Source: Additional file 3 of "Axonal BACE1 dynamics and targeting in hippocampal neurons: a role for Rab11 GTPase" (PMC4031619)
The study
The authors use live imaging of cultured mouse hippocampal neurons and of brain slices from transgenic mice to study how BACE1, an enzyme that cuts amyloid precursor protein, is distributed and moves in neurons.

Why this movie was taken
It is part of the basic description of BACE1 in axons, with no drug or mutant treatment. Primary mouse hippocampal neurons (14 days in vitro, kept at 37°C) were co-transfected with BACE1-YFP (top panel) and synaptophysin-Cerulean, a presynaptic marker (bottom panel). Both panels show the same axon, with fluorescence displayed dark on a light background. The two were filmed one after the other, not simultaneously: the printed clocks (min:s) run 00:00 to 03:00 on top and 04:00 to 07:00 below. Widefield imaging, 1 frame per s, 3 min each. Anterograde (away from the cell body) is to the right. Blue arrowheads mark positions chosen by the authors. Scale bar 20 µm.

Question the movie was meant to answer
How does BACE1 signal behave along the axon over time, and how does its distribution relate to that of synaptophysin?

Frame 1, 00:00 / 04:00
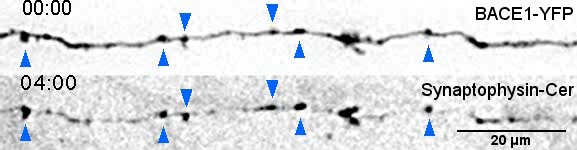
This axon of a cultured hippocampal neuron is both a transport route and a string of presynaptic sites. BACE1, a transmembrane aspartyl protease, makes the first cut in APP towards amyloid-β. It is made in the cell body, so it must reach the axon in membrane carriers; in other work, kinesins drive such carriers outward along microtubules and dynein brings them back. Synaptophysin, a synaptic vesicle membrane protein, also arrives in carriers but accumulates where vesicles cluster in boutons. The movie asks whether BACE1 travels, pauses or stays at those sites.

At the start, BACE1-YFP fills the shaft almost continuously, with denser spots on top. Synaptophysin is more concentrated in discrete puncta, with only weak signal between them. At all six marked positions a BACE1 spot lies at a synaptophysin punctum, and both proteins also accumulate in a large, irregular unmarked swelling, so BACE1 is probably enriched at presynaptic boutons. The continuous shaft signal could be closely spaced carriers blurred together by widefield imaging, or BACE1 in the axonal plasma membrane, and overexpression may add to it.

One frame cannot separate resident pools from passing carriers. Because the markers were filmed four minutes apart, the overlap suggests stable sites but cannot show co-transport.

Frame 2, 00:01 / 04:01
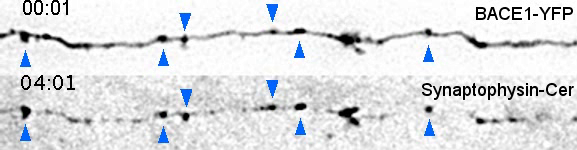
Over this one second, the BACE1 and synaptophysin accumulations at all six marked sites hold their positions and approximate intensities, as does the large unmarked swelling. This fits pools retained at boutons, but one second is too short to prove it, because a paused carrier would look the same.

The weaker synaptophysin signal between puncta in the distal stretch changes slightly in shape, with one faint smear looking more compact. That could be a few vesicles or carriers shifting between neighbouring sites, but the change is close to the noise of this dim channel, so I would not call it transport.

Fast axonal carriers in other studies move at roughly 1 µm/s, so one could have travelled only about a micrometre here. Against the nearly continuous BACE1-YFP in the shaft, so short a step is hard to pick out, and no BACE1 carrier can be followed with confidence yet. The lack of visible movement therefore does not argue against BACE1 transport.

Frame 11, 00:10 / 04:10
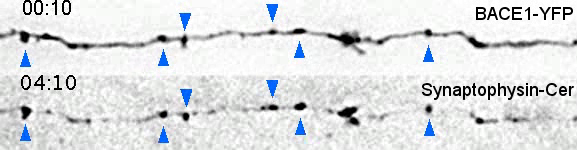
The axon is already moving cargo between its fixed pools. All six marked accumulations and the large swelling hold both proteins through nine seconds in each recording, so retention at boutons is now more likely, though carriers can pause this long.

In the shaft leading to the second marked bouton, a synaptophysin packet advances steadily toward that bouton, about 2.5 µm in 9 s. At roughly 0.3 µm/s it is slower than uninterrupted fast transport, but steady movement in one direction suggests a vesicle packet or precursor carrier pulled by a kinesin, perhaps with pauses too short to resolve.

In its own recording, a faint BACE1 density moves anterogradely toward the fourth marked bouton from about 00:03, roughly 3 µm by 00:10. Another, on the proximal side of the second marked bouton, starts moving retrogradely from about 00:08. Both are dim against the continuous shaft signal and probably are small carriers, so BACE1 traffic here runs in both directions.

Beside the swelling, BACE1 first forms a small blob off the shaft, then a thin, more continuous extension. This may be BACE1 in the membrane of a motile filopodium, but a focus shift could also do it.

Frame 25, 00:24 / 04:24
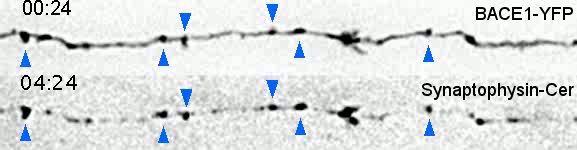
The axon transports BACE1 over several micrometres while the marked pools stay put, so a retained and a mobile fraction coexist. The clearest carrier is retrograde: a weak BACE1 density crosses the proximal shaft from the side of the second marked bouton to the unmarked pair of accumulations nearer the cell body, about 8 µm between 00:10 and 00:21. At about 0.8 µm/s this fits dynein-driven transport. From about 00:18 a similar faint density leaves the last marked bouton's proximal side and runs retrogradely toward the swelling at about 0.9 µm/s.

Anterograde traffic is present too. The density approaching the fourth marked bouton reaches it by about 00:13, and another in the proximal shaft drifts a short way distally. BACE1 carriers moving both ways are known from sympathetic axons, where they average about 1.3–1.4 µm/s (PMC5132087), so these are somewhat slower.

In its own recording, the synaptophysin packet reaches the second marked bouton at about 04:17 and is no longer separable from it. Its vesicles were probably captured there, although blur cannot show mixing. Just past the last marked site, shaft BACE1 is thinner by 00:24. The thin process beside the swelling persists, favouring a real membrane protrusion.

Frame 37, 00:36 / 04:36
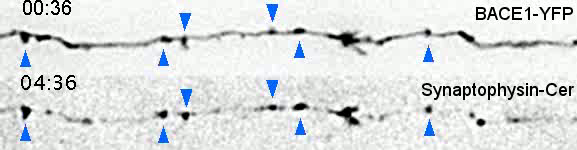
Synaptophysin is now visibly exchanging between neighbouring unmarked sites. In the proximal stretch, beyond the first marked bouton, two unmarked puncta were distinct at 04:24. The signal between them then fills in, and by 04:36 most of it has joined the distal punctum. Probably vesicles or a carrier moved a short way distally and were captured by the more stable cluster, by motors or local vesicle sharing.

Past the last marked site, a small synaptophysin spot on the proximal side of a large unmarked punctum becomes more distinct.

BACE1 is moving the other way. A second faint carrier runs retrogradely from the last marked bouton toward the swelling, about 6 µm between 00:23 and 00:33, then parks beside the unmarked accumulation where the previous one arrived. At the bend past the last marked bouton, the leading edge of the dense BACE1 body creeps proximally by about 1 µm over the interval, a gradual retrograde shift. Slow movement of such a large body could be several carriers under opposing motors or tethers.

All six marked sites still hold BACE1, but at the second one the pool now bulges distally, as if part of it were separating. The thin process persists.

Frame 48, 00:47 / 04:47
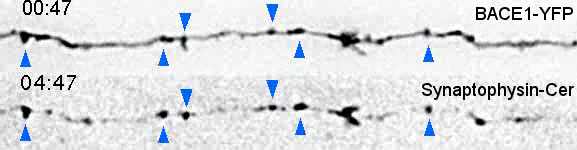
The axon divides a large BACE1 body past the last marked bouton. By 00:47 the dense accumulation has become two spots joined by weaker signal: one has moved retrogradely toward the bouton, continuing its slow creep, while the other stays lower in the bend. Probably one or several carriers separated and moved toward the cell body while the rest stayed tethered.

Synaptophysin splits too, at the fourth marked bouton. At about 04:36–04:38 a small spot leaves its distal side, moves about 1.3 µm and stops there as a separate punctum. The bouton keeps most of its signal, so this looks like a few vesicles being released from a retained cluster, as expected if neighbouring boutons share vesicles (PMC3362565).

At the large unmarked punctum past the bend, the small neighbouring spot weakens from about 04:43 and a faint bridge joins them, as the larger body lengthens slightly toward it. Vesicles may be passing between the two, but a faint spot remains, so they have not fully merged.

At the second marked bouton, BACE1 is now a double body, with its distal half lying just beyond the synaptophysin site. The swelling and its thin process persist.

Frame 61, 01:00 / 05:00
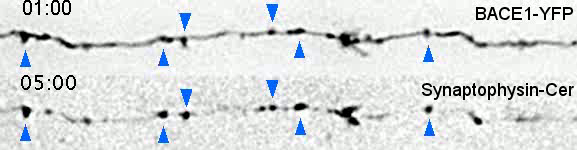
The axon continues to carry the separated BACE1 body slowly retrogradely. Past the last marked bouton, its proximal part lengthens toward the bouton, with its leading tip close to it by 01:00, while a compact spot stays in the bend. From about 00:50 another spot becomes distinct just beyond the bend and edges distally. The two spots seen at 00:47 have therefore not come back together: parts of one loose accumulation are moving apart in both directions, as expected if its carriers are pulled by different motors.

At the swelling, BACE1 had formed a continuous tail on the proximal side. Between about 00:50 and 00:54 this tail pinches off, leaving a separate spot next to the swelling at 01:00. Probably membrane that was in the swelling's neck condensed into a paused carrier; one arriving from the proximal side is less likely, since no track leads there.

In its own recording, synaptophysin just proximal to the fourth marked bouton condenses from a smear into a separate punctum, while a weak cluster in the far distal axon spreads out and fades, perhaps dispersing or leaving focus. The marked synaptophysin pools hold their places, and BACE1 is still present at all six marked sites.

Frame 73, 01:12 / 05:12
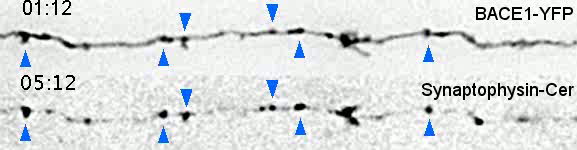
The axon moves BACE1 in both directions at several places at once. Between the swelling and the last marked bouton, the unmarked BACE1 accumulation empties: most of its material runs retrogradely to a small side bump beside the swelling by about 01:07, roughly 3 µm, speeding up as it goes. Probably carriers that had parked there were re-engaged by dynein.

In the proximal shaft, a weak BACE1 density steps distally by about 1.5 µm over the interval, around 0.2 µm/s with pauses, fading as it goes. In the far distal axon, faint densities approach from either side. Past the last marked bouton, the large body continues its retrograde creep, and by 01:12 most of it lies in the half of the shaft nearer that bouton.

The spot on the swelling's proximal side stays, so it is stalled.

In its own recording, the weak far-distal synaptophysin cluster gathers again into a compact spot, so its vesicles loosened only briefly, or focus varied. The new punctum beside the fourth marked bouton persists, and all six marked sites still retain both proteins.

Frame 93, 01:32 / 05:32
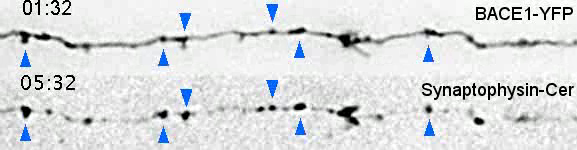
The axon now hands BACE1 from one marked bouton to the next. At the second marked bouton, the distal half of its double BACE1 body detaches at about 01:13 and moves anterogradely, reaching the third by about 01:22 and merging with its edge. The second bouton keeps a smaller compact pool over its synaptophysin, so part of its BACE1 was in transit and part is retained.

At the last marked bouton the movement is inward. The large body from the bend completes its retrograde creep and by about 01:30 abuts the bouton's distal side, after covering roughly 8–9 µm at an average of 0.1 µm/s, while a smaller spot stays at the bend. Such slow, persistent travel suggests dynein working against tethers or opposing kinesins, but the motor is not seen.

Between the third and fourth marked boutons, a BACE1 carrier advances about 4 µm from 01:19 and arrives at 01:31–01:32 at the base of a short spur that was already present. On the swelling's proximal side, a faint carrier runs retrogradely to the fifth marked bouton at 01:15–01:20, at about 0.9 µm/s.

In its own recording, synaptophysin distal to the swelling gathers into a small punctum by about 05:27. All six sites keep both proteins.

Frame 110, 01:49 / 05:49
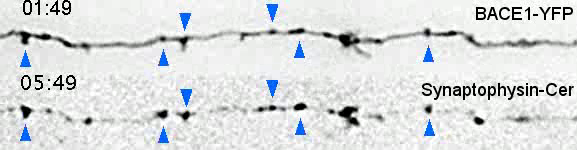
The axon reverses the BACE1 that had reached the last marked bouton, and this time sends it outward. The body stays against the bouton's distal side until about 01:38. By 01:43 it has separated as a dense body, and over the next six seconds it advances from about a quarter to half of the way to the bend, trailing weaker signal. Probably the same carriers that arrived retrogradely switched to kinesin-driven movement. Compact BACE1 remains over the synaptophysin site, so the bouton acted as a turning point for one fraction while retaining another.

At the bend, a BACE1 spot on the distal side becomes compact, then moves proximally and joins the spot already there by about 01:47.

Between the fifth marked bouton and the swelling, a faint BACE1 carrier runs anterogradely at 01:37–01:42, at about 0.8 µm/s, and stops next to the spot on the swelling's proximal side. This retraces the earlier retrograde run.

In its own recording, a weak synaptophysin packet follows the same stretch toward the swelling at 05:32–05:41 and a small punctum beside the swelling strengthens, fitting vesicle delivery. The small cluster just distal to the swelling loosens. All six marked sites keep both proteins.

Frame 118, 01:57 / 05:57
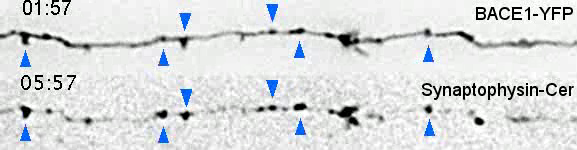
The BACE1 body that left the last marked bouton keeps moving anterogradely and reaches the bend. It advances in small steps from about halfway at 01:49, and by 01:56–01:57 most of the dense signal has gathered at the bend, while the shaft behind it is thinner. Since leaving the bouton it has averaged roughly 0.35 µm/s in one direction, which fits a kinesin-driven carrier, or a short train of them, with brief pauses. The bend still held a smaller BACE1 spot, so the arriving body adds to material already there, and this place probably acts as a stopping point. Blur hides whether the membranes merged. A compact BACE1 pool remains at the bouton.

In its own recording, synaptophysin changes little at the marked boutons, and the small cluster distal to the first of them holds its position and strength. The far-distal cluster spreads into two adjacent parts, as if a loose group of vesicles were dividing along the axon. All six marked sites keep both proteins.

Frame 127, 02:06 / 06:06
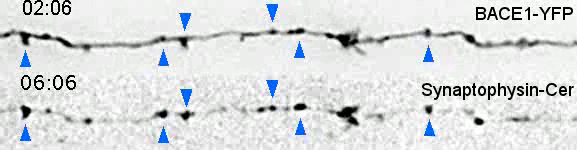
The axon now mobilises BACE1 near the first marked bouton. Just beyond it, a small BACE1 density that lay between two denser shaft patches joins the distal patch over the first few seconds. By 02:06 they form one elongated body, with a clearer gap behind it, so some of this material was only paused and can advance anterogradely. The bouton's own pool stays throughout.

Farther along, BACE1 that had stopped at the base of the spur between the third and fourth marked boutons starts moving distally from about 02:00, and a faint density approaches the second marked bouton from the proximal side. Anterograde steps are thus occurring at several sites. The BACE1 that reached the bend draws together by about 02:03 and stalls there.

Synaptophysin is moving too, in its own recording. The small punctum beside the swelling closes on it and merges by about 06:03, probably delivering its vesicles. From about 06:03 a faint packet leaves the stretch beyond the last marked bouton and runs anterogradely at roughly 0.7 µm/s, coming close to the large unmarked punctum past the bend. Fast transport can therefore feed these clusters. All six marked sites keep both proteins.

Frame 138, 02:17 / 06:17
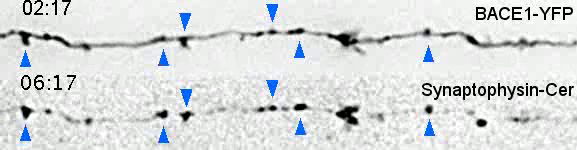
The axon moves BACE1 back toward the first marked bouton while sending another body forward elsewhere, so short transport steps here are bidirectional. The elongated body just beyond the first bouton extends proximally from about 02:10, and by 02:17 dense signal nearly fills the gap behind it. Probably a carrier reversed, by dynein taking over from kinesin, though one entering from the proximal patch would look similar. The advance I described at 02:06 was therefore not a lasting departure.

Between the third and fourth marked boutons, the BACE1 that left the spur's base condenses into a compact, dense body by about 02:11 and continues anterogradely, stopping by 02:17 just short of the fourth bouton. It has travelled about 3 µm since 02:00, around 0.2 µm/s, and the bouton's own BACE1 stays separate from it.

In its own recording, the synaptophysin packet reaches the proximal side of the large punctum near the bend at about 06:08. From about 06:10 this punctum rounds up and shifts distally, by roughly 0.5 µm by 06:17, while the marked puncta stay put. Its vesicle cluster probably shifts as a unit, although local axon movement could contribute. All six marked sites retain both proteins.

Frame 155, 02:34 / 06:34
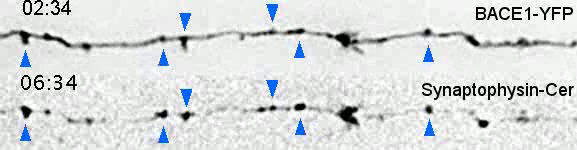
The axon sends BACE1 back toward the cell body from the second marked bouton. Material gathered on that bouton's proximal side spreads retrogradely from about 02:22, and by 02:34 a faint density lies about 5 µm closer to the cell body. Probably a small carrier left by dynein, slowly at first and then faster. It is dim, so this track is less certain than the dense ones. BACE1 just beyond the first bouton stays close to it, and BACE1 at the bend remains paused apart from a slight distal step.

At the third marked bouton, BACE1 still fills a short stalk that has been present since the start and now looks fuller, probably a small side protrusion.

In its own recording, the weak far-distal synaptophysin cluster gains a side spot from about 06:27, just off the shaft. BACE1 also bulges off the shaft at this place in its recording, and has done so for more than a minute, so vesicles are probably entering a small protrusion or side bouton that already contained BACE1 membrane. The large punctum near the bend pauses in its distal creep. All six marked sites still hold both proteins, with less BACE1 at the second and fourth than at the start.

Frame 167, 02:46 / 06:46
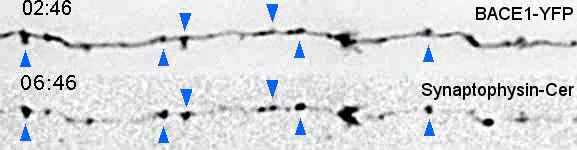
The axon is now moving a whole synaptophysin cluster while its neighbours stay anchored. The large unmarked punctum past the bend creeps distally in small steps, by about 0.7 µm over 12 s, and lengthens slightly along the axon, with a thin tail of signal behind it. The last marked bouton and the far-distal cluster on either side hold position, which makes simple movement of the axon less likely, though a local shift of that stretch remains possible. The vesicles probably move as a loosely anchored packet. In other work, single vesicles freed from clusters move in bouts of about 1 µm on growing actin (PMC7578807), which is one way such a slow shift could arise. The side spot at the far-distal cluster persists.

In its own recording, BACE1 at the fourth marked bouton falls at about 02:43–02:46 while the dense body just proximal to it grows toward the cell body. Part of the bouton's pool has probably left retrogradely and joined that body, so even marked pools can exchange material. The small carrier that left the second bouton has stopped in the proximal shaft as a distinct spot. BACE1 at the bend is still stalled. The thin process beside the swelling looks shorter, perhaps through retraction or loss of focus.

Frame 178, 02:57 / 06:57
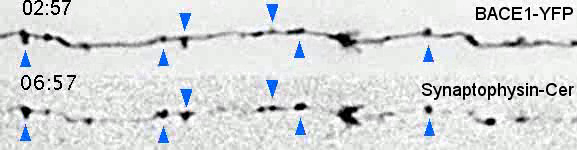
The axon splits the BACE1 held just beyond the first marked bouton, retaining part and sending part a short way outward. One elongated body begins to pinch by about 02:48. By 02:52 a gap separates a round spot, which stays near the bouton, from a dense stretch that has shifted slightly distally, and this holds to 02:57. Probably a carrier, or several, was pulled forward by kinesin while the rest stayed tethered.

In the proximal shaft, the small BACE1 carrier that had left the second marked bouton makes a U-turn. After a pause of about ten seconds it moves anterogradely from 02:46, roughly 4 µm in 8 s, and rejoins the signal on the bouton's proximal side by about 02:55. Such a reversal in mid-axon fits one carrier holding both kinesin and dynein, and the bouton as a place it leaves and returns to.

In its own recording, the large synaptophysin punctum past the bend creeps on until about 06:50, then stops, with weak signal trailing proximally, perhaps vesicles left behind. The far-distal cluster tightens and its side spot fades. All six marked sites still hold both proteins, although BACE1 at the fourth remains weaker after losing material to its neighbour.

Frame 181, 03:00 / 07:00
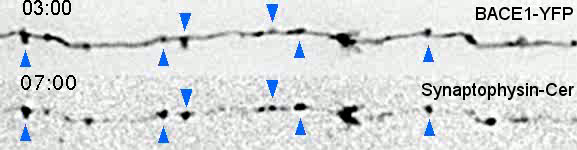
The axon ends the recording as it has behaved throughout, holding presynaptic pools while cargo shifts within and beside them. Just beyond the first marked bouton, the gap between the round BACE1 spot and the stretch that had moved outward narrows from 02:58, and by 03:00 weaker signal bridges it. The split was therefore brief, and carriers there probably make short bidirectional steps within a loose cluster, although blur could bridge two bodies that remain separate.

In its own recording, synaptophysin stays where it was at 06:57: the marked puncta, the large punctum past the bend with its proximal tail, and the swelling all hold.

All six marked sites keep both proteins to the end, the fourth with clearly less BACE1 than at the start. Over three minutes, this supports partial BACE1 retention at presynaptic sites alongside a mobile fraction that travels both ways, pauses beside boutons and sometimes reverses. It cannot show whether the retained BACE1 sits in synaptic vesicles, endosomes or plasma membrane, or whether the two proteins travel together. Immunogold in mossy fibre terminals places BACE1 on vesicles, likely endosomes (PMC3753469).

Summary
This axon combines long-lived presynaptic pools with busy two-way membrane traffic between them. BACE1 and synaptophysin persist at all six marked sites and the swelling throughout their separate recordings, without measurable drift of the sites. Signal summed around the second and fourth sites falls by more than a third for BACE1, beyond the roughly 13% loss along the whole axon, and by less than a tenth at the first, so retention is partial and differs between boutons.

Mobile BACE1 takes two forms. Faint, small carriers move at about 0.5–0.9 µm/s: retrogradely through the proximal shaft (00:08–00:21) and from the last marked bouton toward the swelling (00:18–00:33), then back and forth between the swelling and the fifth bouton (01:15–01:20, 01:37–01:42). Large, dense bodies move more slowly. One creeps 8–9 µm retrogradely from the bend to the last marked bouton by about 01:30, waits, and returns to the bend by 01:57 at about 0.35 µm/s. Another leaves the second bouton at 01:13 and joins the third. A third stops beside the fourth at 02:17, and later gains BACE1 as that bouton loses some. A small carrier leaves the second bouton and makes a U-turn (02:22–02:55).

Synaptophysin packets also travel. One reaches the second bouton at 04:17, another splits from the fourth at 04:36–04:38, and a small punctum joins the swelling by 06:03.

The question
BACE1 forms a nearly continuous shaft signal with denser accumulations, some stationary for three minutes, and a mobile fraction moving in both directions with pauses and reversals. Another BACE1-YFP axon from the same study shows both types of movement as well. The marked accumulations coincide with synaptophysin puncta at the start and still do at the end, so BACE1 is probably enriched at presynaptic sites, as reported for mossy fibre terminals (PMC3753469). The match is incomplete, since BACE1 also fills the shaft, and its densest moving bodies pause beside boutons or at the bend.

Sequential filming supports shared stable sites, not co-transport. Widefield blur hides small carriers and the compartment holding BACE1, and the densest spots are saturated in the display, which limits intensity readings. One axon, author-chosen sites and overexpression prevent generalisation.

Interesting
1. BACE1 bodies dock beside marked boutons, leave part behind and move on or turn back: second to third bouton at 01:13–01:22, and the last bouton at 01:30–01:57. Boutons may be stopping and turning points that exchange carriers with a retained pool. Fairly sure of the movements, moderately of the exchange. Photoactivate BACE1 in single boutons and follow it, with simultaneous two-colour imaging and motor inhibition.

2. The large synaptophysin punctum past the bend moves about 2 µm distally between 06:10 and 06:52 while its neighbours hold, starting just after a faint packet reached it. It could be a loosely anchored vesicle cluster, destabilised by or simply coinciding with that arrival. I am sure of the shift, less of the cause: the local axon could be moving. Co-image an active-zone protein and a membrane marker, then perturb actin or microtubules.

3. BACE1 fills small side structures: a stalk at the third marked site from the start, a thin process beside the swelling that later shortens, and a bulge at the far-distal cluster, where synaptophysin also forms a side spot from 06:27. BACE1 membrane may occupy axonal protrusions before vesicles gather in them. Low to moderate confidence, because focus could contribute and the two markers were not filmed together. Use a membrane marker, z-stacks and surface labelling of BACE1.

